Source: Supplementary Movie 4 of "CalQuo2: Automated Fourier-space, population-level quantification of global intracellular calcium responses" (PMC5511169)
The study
The authors build software that measures calcium in many single cells at once, and test it on Jurkat T cells (engineered to express the 1G4 T-cell receptor and CD8) dropped onto glass coated with different ligands, or with no ligand.

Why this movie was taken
It is one of five, one per surface. By caption and file order, this surface carries 4D:MHC, a variant NY-ESO-1 peptide on MHC class I that binds the 1G4 receptor with a fast off rate. Cells are loaded with Fluo-4 AM (grey, brighter when calcium rises). Spinning-disk confocal, 10x air objective, 37 °C, single panel. A few labelled cells were deposited beforehand to find focus; the rest are pipetted on during filming. Ionomycin, which raises calcium in all cells as a check, is added for the last 82 s (from about 738 s). Recorded every 0.82 s for about 13.5 min; this file holds 298 frames, about 2.7 s apart by the printed clock (0 to 811.8 s). Scale bar 100 µm.

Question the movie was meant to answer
How does calcium in individual cells behave over time on this surface, and how much does it differ between cells?

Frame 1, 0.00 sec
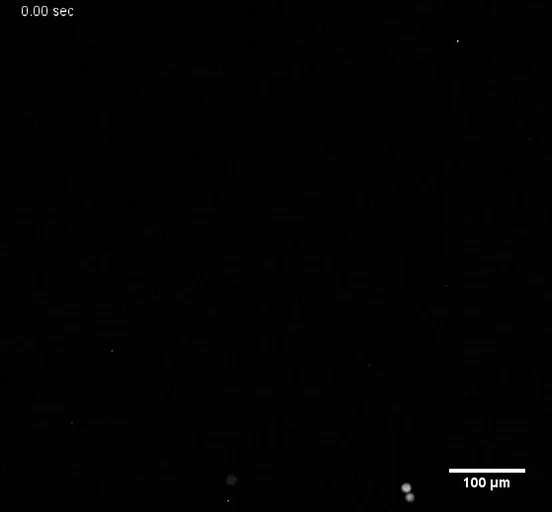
Each Jurkat T cell here carries the 1G4 receptor and CD8, and the glass plays the part of the antigen-presenting cell by displaying 4D peptide on MHC class I. From other work, when 1G4 engages the peptide and CD8 grips the MHC, Lck phosphorylates the receptor's CD3 chains. ZAP-70 and LAT then activate PLCγ1, and the IP3 it makes empties calcium from the ER. STIM1 senses the emptied store and opens Orai1 channels, so entry from outside can sustain the rise that Fluo-4 reports. Because 4D lets go quickly, many bonds may break before these steps finish, so responses could be weaker, later or more variable than with a long-lived ligand. The experiment asks how each cell handles that, with each cell's clock starting when it lands.

For now the surface is nearly unoccupied. Only three rounded cells, about 12 µm across, are present, presumably the ones deposited for focusing: a touching pair and a much dimmer single cell. The pair may hold higher calcium after already contacting the ligand, but Fluo-4 is not ratiometric, so uneven dye loading or focus could also explain the difference. The rest of the glass is bare of cells, so the population response has yet to begin.

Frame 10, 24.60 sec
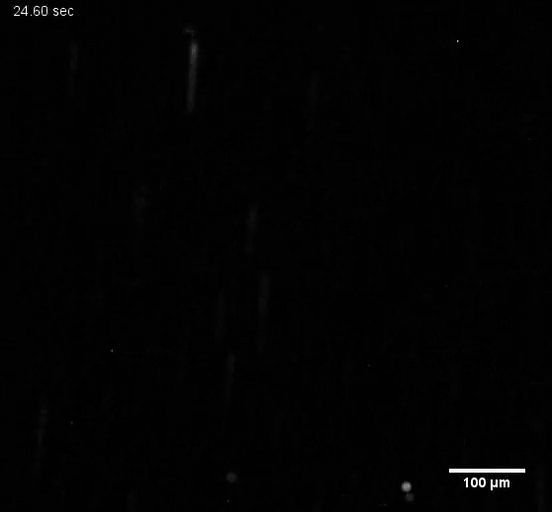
The new Jurkat cells have reached the field but are still suspended in moving fluid, so sustained contact with 4D:MHC has not visibly begun. The glass stayed empty of newcomers until about 16 s, and by 21 s cells were sweeping past. Each now smears into a parallel streak roughly 60-100 µm long, meaning it travels several cell diameters within one exposure of at most 0.82 s. At that speed any touch would be brief, probably too brief for 1G4 and CD8 to hold a ligand while CD3 phosphorylation and the later steps run. Streak brightness says little about calcium, because motion and height above the focal plane dilute the Fluo-4 signal.

The three earlier cells stay in place, which suggests they adhere to the glass. The touching pair was already changing before any newcomer arrived. One member faded steadily to about half its signal by 19 s, as if pumps were clearing calcium from an earlier rise, while its partner dimmed and rebrightened at least once. All three then dipped together at 21 s as the fluid arrived. That shared dip is probably a brief focus disturbance, but it does not account for the earlier, separate changes.

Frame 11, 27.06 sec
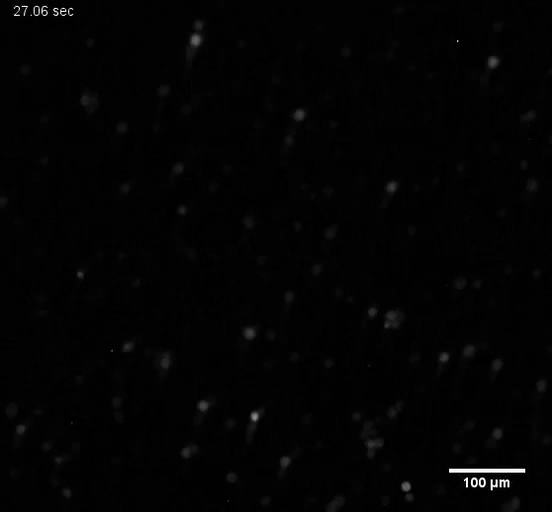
The Jurkat cells have slowed enough that gravity can begin delivering them to the ligand. The streaks have given way to dozens of rounded cells with short, faint tails, so each spent most of this exposure near one spot. Some tails bend or point two ways, suggesting the current was changing direction as it died down.

Many cells are dim and blurred beside sharper ones, consistent with a suspension spread over different heights. Cells this size should sink at a few µm per second, so landings, and with them each cell's 1G4-4D:MHC clock, will probably be staggered. A few cells travel as clumps and may land together.

The sudden signal is not a calcium response: from other work, receptor engagement takes at least several seconds to raise calcium, and stopped cells simply concentrate their Fluo-4 light. Brightness differences could reflect height, dye loading or resting calcium. The three earlier cells have not moved, strengthening the case that they adhere.

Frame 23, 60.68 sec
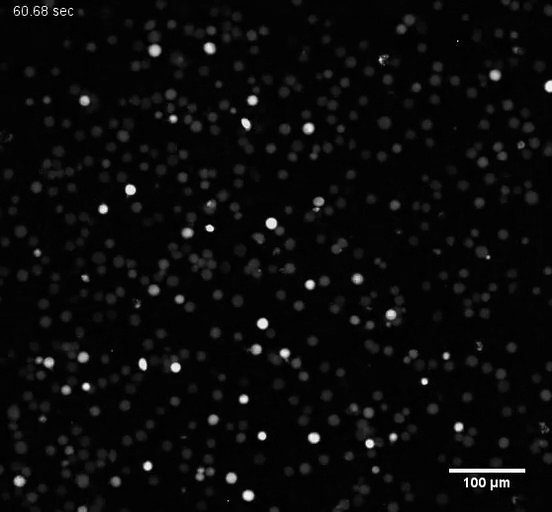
The Jurkat cells are still landing while individual cells already raise calcium one by one. Roughly half of the eventual population was on the glass by 33 s and about two-thirds by 44 s, sharp, round and nearly stationary, but newcomers were still appearing at 61 s. Cell clocks are therefore staggered by tens of seconds. Most cells still show low Fluo-4 signal, but a scattered minority has brightened, several between about 55 and 61 s, while touching neighbours stayed dim. That rules out a focus change across the field.

Jumps this abrupt fit IP3 opening ER stores, with Orai1 entry possibly following, and a delay of 20-30 s after the first landings leaves time for 1G4 signalling. Spontaneous or contact-induced release remains possible. The dim focusing cell, on the glass from the start, fired only at about 44 s, so contact time alone does not set the onset.

The responders differ in form too: some hold their signal, one bright at 33 s soon faded, and another dimmed and then flared again, perhaps by refilling and re-releasing its stores. The compact or elongated cells that have been bright since about 33 s may instead be damaged and leaking calcium inward.

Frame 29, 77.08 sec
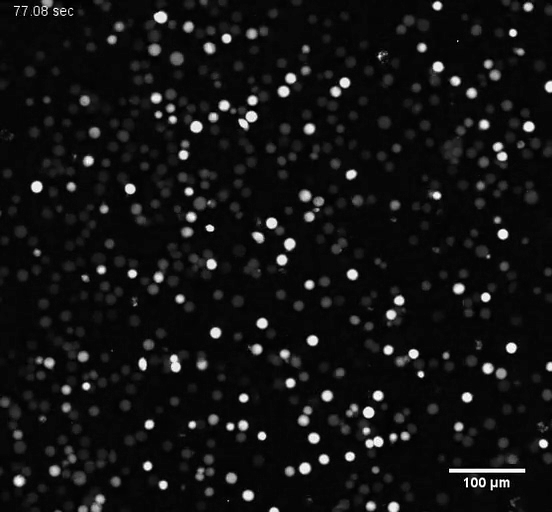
The Jurkat population is now being recruited quickly. Strongly bright cells have increased roughly two- to threefold in 16 s, although many cells remain dim. Each newcomer seems to cross a threshold: many go from resting signal to near-full brightness between successive frames, within about 3 s, and most then stay high until 77 s. IP3 receptors probably produce that switch, because calcium released from the ER opens more of them, and Orai1 may be starting to hold the level up. The brightest cells may saturate the display, hiding differences in peak height.

Cells join steadily and in scattered places, with no front passing between neighbours, so each appears to run its own clock. Variable delays fit short-lived 4D bonds that only sometimes complete proximal signalling, but differing landing times or cell states could do the same. Not every response lasts: at least one earlier responder has faded gradually. The surge some 30-45 s after settling fits receptor triggering, though ligand-independent contact is still not excluded.

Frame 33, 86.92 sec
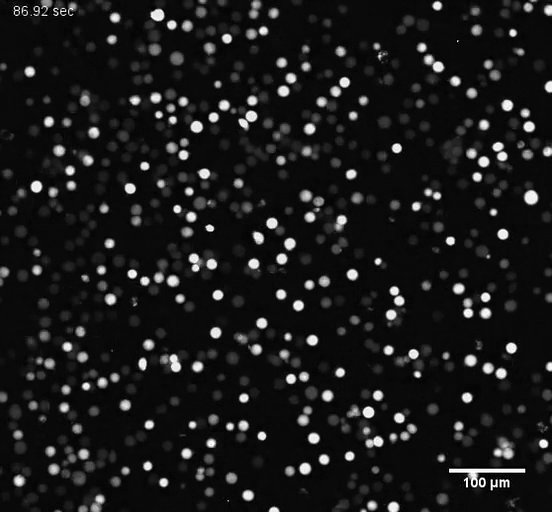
The Jurkat population is still recruiting responders quickly: strongly bright cells have increased by roughly half in 10 s, yet many stay at resting signal, so this surface has not pushed every cell past threshold. A large, dim cell shows the switch in two steps, partly brightening in one frame and reaching near-full signal in the next, then holding, as expected if ER release passes into Orai1 entry.

Other cells behave differently from the start. At least two flared and had partly dimmed within about 5-7 s, probably because PMCA and SERCA pumps outpaced entry, perhaps when 4D bonds failed to sustain IP3 production.

Some adjacent cells fired a few seconds apart, which might reflect shared landing times or contact, but chance is likely at this density, and a nearby dim clump stayed silent. Two small responders also shifted by about 10 µm around the time they brightened, so a calcium rise apparently does not require firm arrest.

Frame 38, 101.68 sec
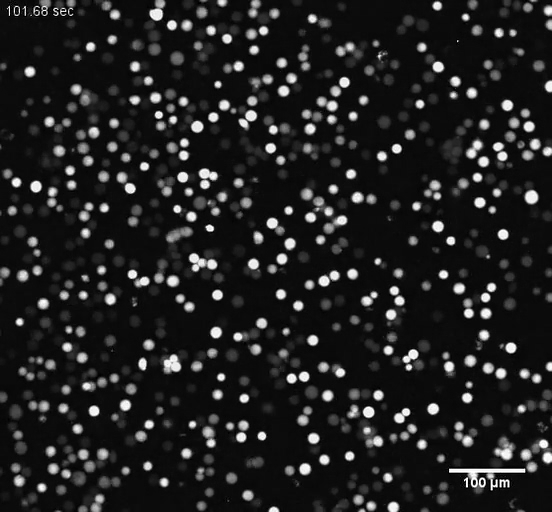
The Jurkat population keeps adding responders about a minute after most cells landed. A few cells are still landing, so late arrival explains part of the spread. Cells well above resting signal have increased by perhaps a third to a half in 15 s. Several switched within one frame and have held since, one by about 90 s and another by 95 s, which fits ER release followed by Orai1 entry.

Many newcomers reach only intermediate brightness, so the response is not all-or-none in size, although dye loading and height also set that level. Between 98 and 102 s, two neighbours touching an earlier responder brightened together. Contact or a shared landing time might explain this, but the large dim clump is still silent, so contact alone is not enough.

An irregularly shaped cell dimmed, flared at 98 s and dimmed again. It had already peaked near 71 and 87 s in the same place, while its neighbours held steady, so repeated store release is likelier than tumbling. A blurred group drifting against a settled cell shows some cells remain loosely attached.

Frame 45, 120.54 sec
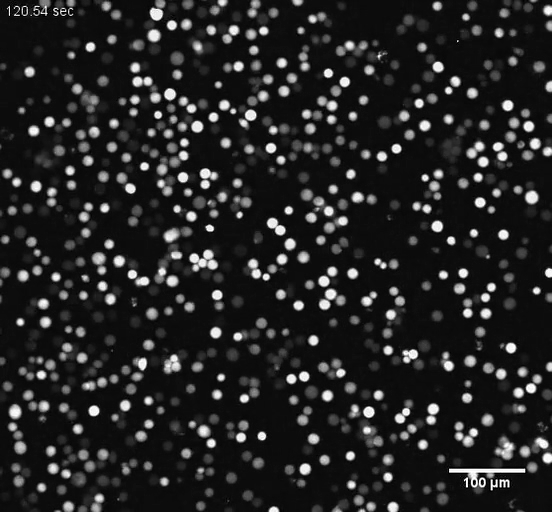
The Jurkat population has reached its peak: strongly bright cells stopped increasing near 115 s, with roughly six cells in ten now clearly raised, because losses have begun to match gains. Some resting cells still switch abruptly: one beside an earlier responder became bright between 102 and 104 s and held through 120 s, and a large dim cell rose by about 109 s and also held. Such late recruits fit repeated brief 4D bonds that eventually trigger enough IP3, although slow adhesion or late landing could give the same delay.

Meanwhile, several isolated responders have dimmed in place while their neighbours stayed bright. In them, PMCA and SERCA probably now outpace Orai1 entry. Two cells next to an earlier responder brightened in turn, near 109 and 118 s, but the large clump remains silent.

The irregular cell that flared at 98 s fell back to a low signal over about 10 s and has stayed there. Its outline is intact and it has flared more than once, so pumps have probably cleared a store-release pulse; membrane damage need not be invoked.

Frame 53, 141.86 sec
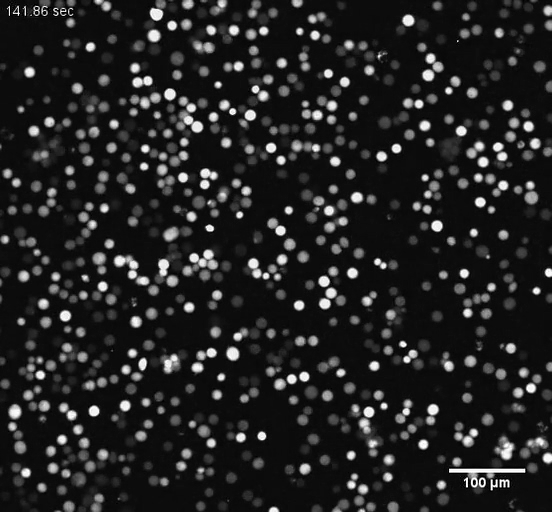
The Jurkat population has passed its peak and begun to decline: cells still cross threshold, but about twice as many earlier responders have fallen back, and strongly bright cells are down by about a tenth in 21 s. A large cell that had stayed dim switched on by about 129 s and held through 142 s, as did a smaller one. Another large cell fired only in the last frame, up to two minutes after arrival. Such waits fit rare successful runs of short-lived 4D bonds, although slow store filling or adhesion could also delay a cell.

Response shape differs as much as onset. One cell flared at 128-131 s and had faded to rest by 137 s, probably ER release without sustained Orai1 entry. Another flickered in place after switching on at 123 s, with further peaks near 134 and 142 s, while its neighbours stayed steady. At about 10 s apart, these peaks look like repeated IP3-receptor release, which in other work underlies fast Jurkat oscillations beneath slower ones set by Orai1 entry (PMC10641176). Several long-bright cells declined more gradually, which suggests clearance outpacing entry, though bleaching or dye loss may contribute. The large dim clump remains silent.

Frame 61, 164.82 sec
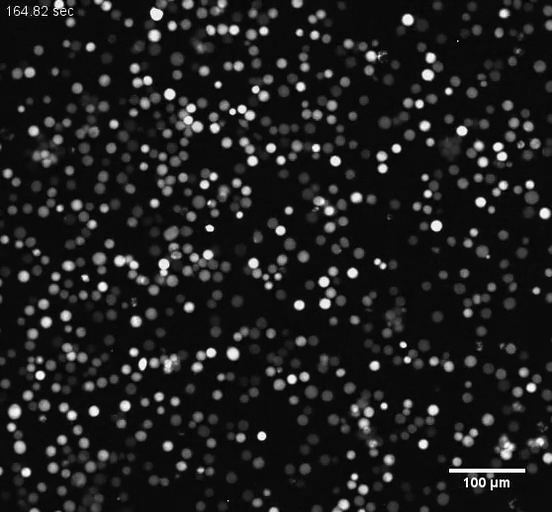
The decline of the Jurkat population has accelerated: about five responders lose calcium for every resting cell that crosses threshold, and strongly bright cells are down by about a quarter in 23 s. Individual responders fade in place over about 5-10 s, much slower than the one-frame onset, as expected if PMCA and SERCA clear calcium once IP3 or Orai1 entry wanes. In one touching pair, one cell dimmed by 153 s while its partner stayed bright. Such differences argue against focus drift or bleaching alone.

Recruitment continues at a trickle. A cell beside a steady responder fired by 144 s and held, a large one by about 153 s, and another was newly bright in the last frame, so threshold responses remain available for 4D to trigger.

One small cell, bright at 142 s, dimmed by 150 s and brightened again in place by 165 s, consistent with store refilling and re-release. Fading need not mean that 1G4 signalling has stopped, since some cells may oscillate. The large clump stays silent.

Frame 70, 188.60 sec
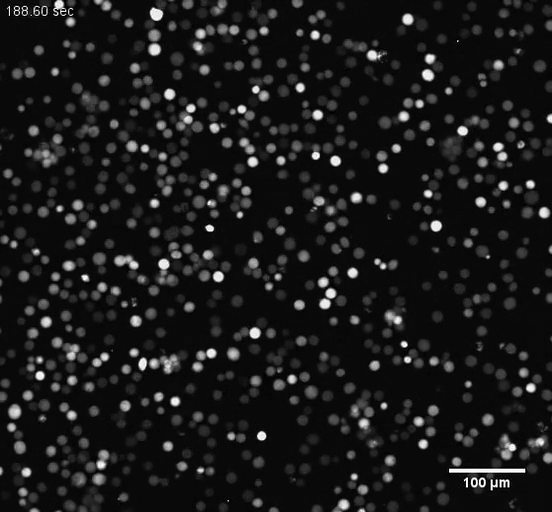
The Jurkat population keeps sliding out of its high-calcium state: strongly bright cells are down by perhaps another third. Many responders fade in place to intermediate or near-resting signal, while scattered others hold almost unchanged. That contrast argues against focus drift or bleaching as the main cause. PMCA and SERCA probably now clear calcium faster than Orai1 admits it, as if short-lived 4D bonds often fail to keep IP3 production going.

New responses still begin. One cell switched on by 170 s, another by 173 s and a third by 185 s, and all remain bright. By contrast, the irregular cell that flared at 98 s flared again by 170 s, held for about 15 s and sank back almost to baseline by 189 s. This return in place shows that its stores and dye had survived the earlier pulses. Another cell peaked near 180 s and had partly dimmed within 5 s. Such short pulses suggest store release without lasting entry.

A formerly dim clump now contains brighter cells, possibly because some raised calcium, although rotation or settling could expose them. The large dim clump noted earlier remains silent.

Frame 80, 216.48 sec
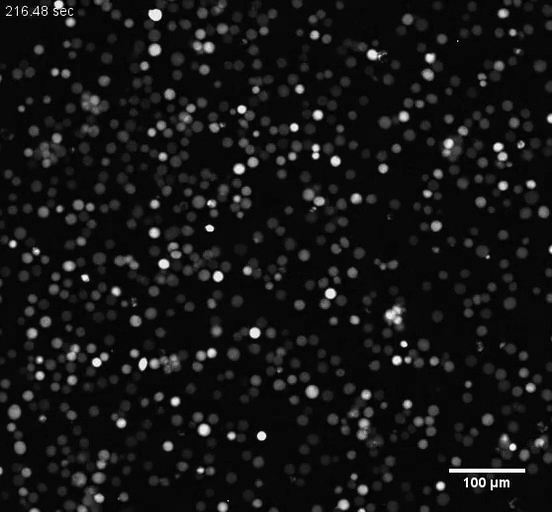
The Jurkat population keeps falling back toward resting calcium, with strongly bright cells down by perhaps another third, while a few cells still cross threshold. In a cluster of three earlier responders, one stays bright while the other two fade, so signalling and pumping balance differently even between neighbours.

Late responses remain diverse. A large cell fired by 193 s, then declined slowly. A small one rose over about 197-202 s and held, probably supported by Orai1 entry. Another peaked near 193 s and was almost back to rest within about 8 s, as expected for store release without lasting entry. One large bright cell appeared by 207 s where none was visible, so it may have landed late.

The large dim clump is no longer silent: one member became strongly bright by about 197 s and held, and a second rose by about 211 s. Membership therefore delays rather than prevents a response, perhaps because few clumped cells touch 4D:MHC, although rotation could also expose a brighter cell.

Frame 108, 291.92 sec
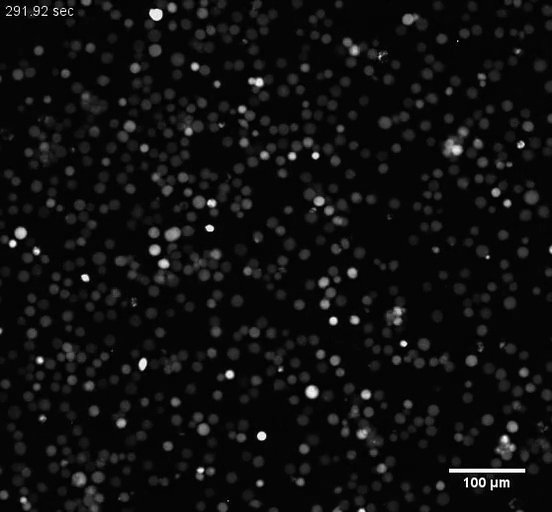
The Jurkat population has largely fallen back toward resting calcium: strongly bright cells have roughly halved, and many intermediate cells have dimmed too. Two isolated responders held until about 241 and 254 s, then sank toward rest in place, as if PMCA and SERCA finally outpaced Orai1 entry.

Signalling has not stopped, however. A cell next to a steady responder switched on between 241 and 254 s and held, a touching pair rose over the same period, and two large cells are bright at 292 s, having been quiet before about 273 s. Another was bright only around 254 s. Two earlier responders dimmed, then rose again in place, probably by refilling and re-releasing stores, so part of the decline may be a shift to intermittent pulses.

The late-responding clump gained several bright members by 229 s, fitting delayed recruitment. The compact or elongated bright cells behave differently. Some sit at the display limit, but several smaller ones have been brightening slowly and steadily since the first minute or two, with no abrupt onset. A slow inward calcium leak through a damaged membrane would do this better than receptor triggering, and their continued rise opposes bleaching as the cause of the general decline.

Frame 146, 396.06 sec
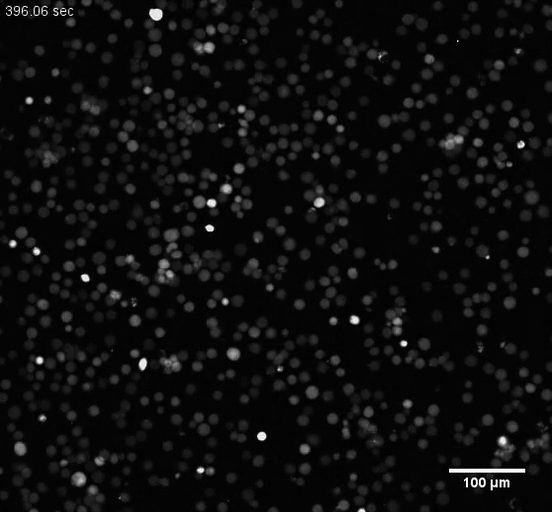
The Jurkat population has fallen further toward resting calcium, with strongly bright cells down by perhaps another third, but several cells still pulse. The large cell that was newly bright at 292 s dimmed by 308 s, partly recovered at 344 s, peaked again near 361 s and then faded, without leaving its place. Another large cell was bright at 308 s, dim at 329 s, bright again at 344-362 s and quiet by 380 s. A small earlier responder dimmed, flared at 362 s and was low by 380 s.

These repeats strengthen the case for intermittent signalling and oppose bleaching or dye loss in those cells. In other work, Jurkat cells oscillate over one to two minutes as ER stores and Orai1 entry feed back on each other; brief 4D bonds restarting IP3 production could look similar.

Other cells differ: one fired by 329 s and a nearby, non-touching cell by 344 s, both then waning, while a few hold steadily. A large cell and a touching pair are newly bright at 396 s, so the quiet population still contains cells able to respond.

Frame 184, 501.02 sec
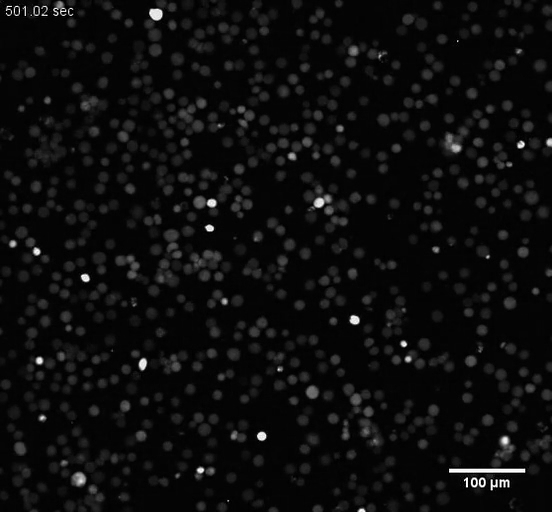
The Jurkat population has settled near resting calcium, with strong signals now rare apart from the persistently bright, mostly compact cells suspected of damage. What remains is mainly scattered single-cell pulses. One cell was dim at 396 s, bright at 413 s and dim again by 431 s; another was quiet at 464 s, bright at 484 s and back near rest by 501 s. Such brief pulses suggest ER release without lasting Orai1 entry.

Other cells clear calcium slowly: the large cell that pulsed at 308 and 344-362 s jumped again by 404 s, partly declined, flared once more near 459 s and is only now nearing rest. This staircase suggests entry that persists between repeated releases. The touching pair newly bright at 396 s also faded. A neighbour of a steady responder rose by 484 s and stayed up, while the early-silent clump dimmed, blurred and brightened again, by renewed signalling or rotation.

These fresh responses, more than seven minutes after settling, show the signalling pathway still works. Sparse 4D triggering or receptor downregulation could explain the quiet, but spontaneous pulses are not excluded.

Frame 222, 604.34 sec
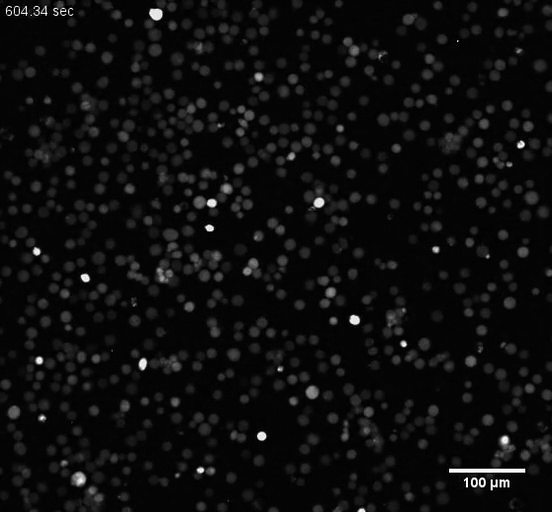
The Jurkat population has reached a low-activity plateau: most cells stay near resting calcium while a few pulse independently. The large cell still above rest at 501 s dipped, flared strongly by 536 s, then declined over the next 50 s without returning fully to rest. A cell beside a steady responder also fired by 536 s and waned slowly. Such tails suggest that Orai1 entry outlasts ER release and weakens gradually. A touching pair bright only around 552 s fits release without lasting entry.

One small cell fired by 536 s and its touching neighbour rose by about 568-588 s, but a delay this long does not demonstrate communication. The neighbour described as staying up at 484 s was near rest by 536 s, so its response was merely longer. The early-silent clump has dimmed again, while another clump brightened, faded and rebrightened, possibly with rotation.

Some cells clearly remain excitable. Rare productive 4D engagement with receptor downregulation, or spontaneous release, could explain this sparse activity.

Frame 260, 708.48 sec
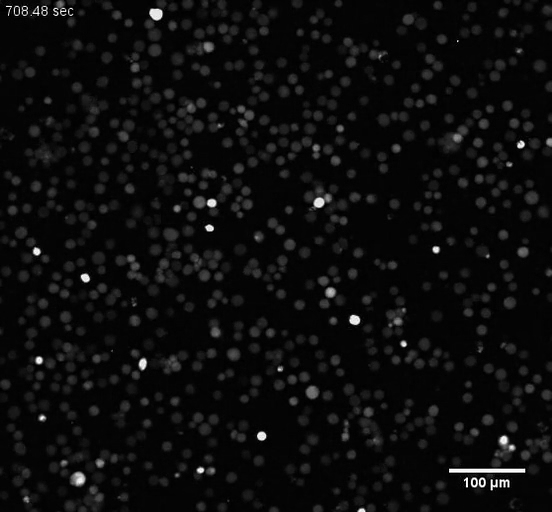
The Jurkat population remains near resting calcium, and its isolated pulses are mostly smaller than in the first minutes. One cell that was raised at 604 s sank toward rest by about 640 s and was bright again at 708 s in the same place, so its stores probably refilled and released again. Another was clearly bright only around 672 s, too brief to suggest much Orai1 entry. By contrast, a small cell rose to an intermediate level by 657 s and stayed there through 708 s, which suggests weak entry balanced by PMCA and SERCA.

Two neighbours of a persistently bright cell fired separately, one near 657 s and the other by 691 s, so the contact did not synchronise them. A clump with several raised members held until about 640 s, then quieted by 672 s.

Rare productive 4D bonds or spontaneous release still fit. Bleaching may lower pulse height slightly, but cannot explain the renewed rises. Most cells that are quiet now gave a large rise in the first minutes, so they could report calcium then. Whether their dye and stores still can awaits ionomycin.

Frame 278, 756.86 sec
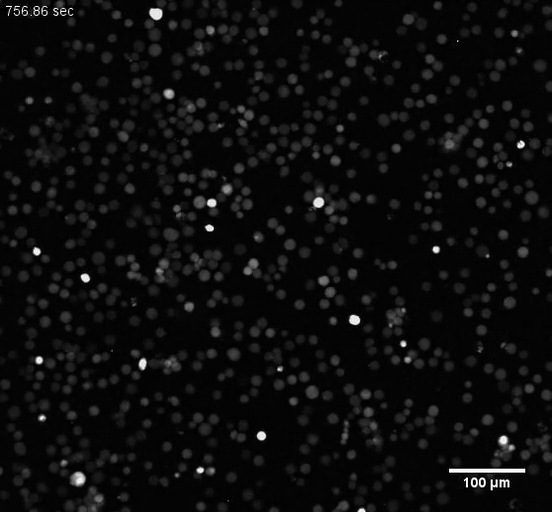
The Jurkat population is still near resting calcium, with only scattered cells responding, although ionomycin was due from about 738 s. Ionomycin carries calcium across membranes without needing 1G4 or PLCγ1, so its arrival should raise nearly all viable cells together. Most stay dim 19 s after the stated addition, probably because the drug is still mixing toward the glass or was added slightly later.

The responses visible here look individual. One cell rose by 724 s and kept an intermediate signal; another was partly raised by 732 s, bright by 741 s and still high at 757 s. Both began before the stated addition, so ionomycin is not needed to explain them. A third fired by 732 s, and its touching neighbour rose by about 749 s. A cell newly raised at 757 s could be an early ionomycin responder, but one cell cannot show that.

Meanwhile, a cell bright at 708 s declined gradually, as clearance overtook entry. Most of the quiet cells responded strongly in the first minutes, but their present capacity remains untested.

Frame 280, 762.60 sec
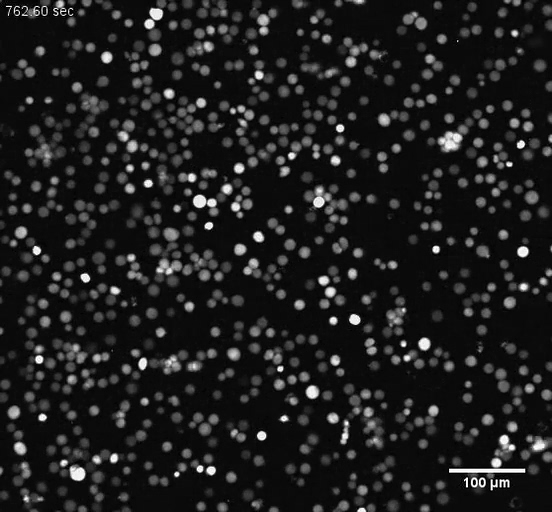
Ionomycin has now almost certainly reached the Jurkat cells, and the population is raising calcium together for the first time. Most previously dim cells brightened modestly by 759 s and clearly more by 763 s, across the whole field and with no obvious front. That synchrony contrasts with the scattered, one-frame switches on 4D:MHC, and fits a drug that bypasses 1G4 and PLCγ1. The lag of about 20 s after the stated addition supports slow mixing. Ionomycin probably releases ER calcium directly and carries some across the plasma membrane, while emptied stores open Orai1.

The rise is uneven. A large cell touching a steady responder reached near-maximal signal by 759 s, and several clump members followed by 763 s, while many cells are only intermediate. Unequal drug delivery, dye loading or store content could explain this; a focus shift alone would not. Many quiet cells therefore still held responsive Fluo-4, so their silence was not simply bleaching or dye loss.

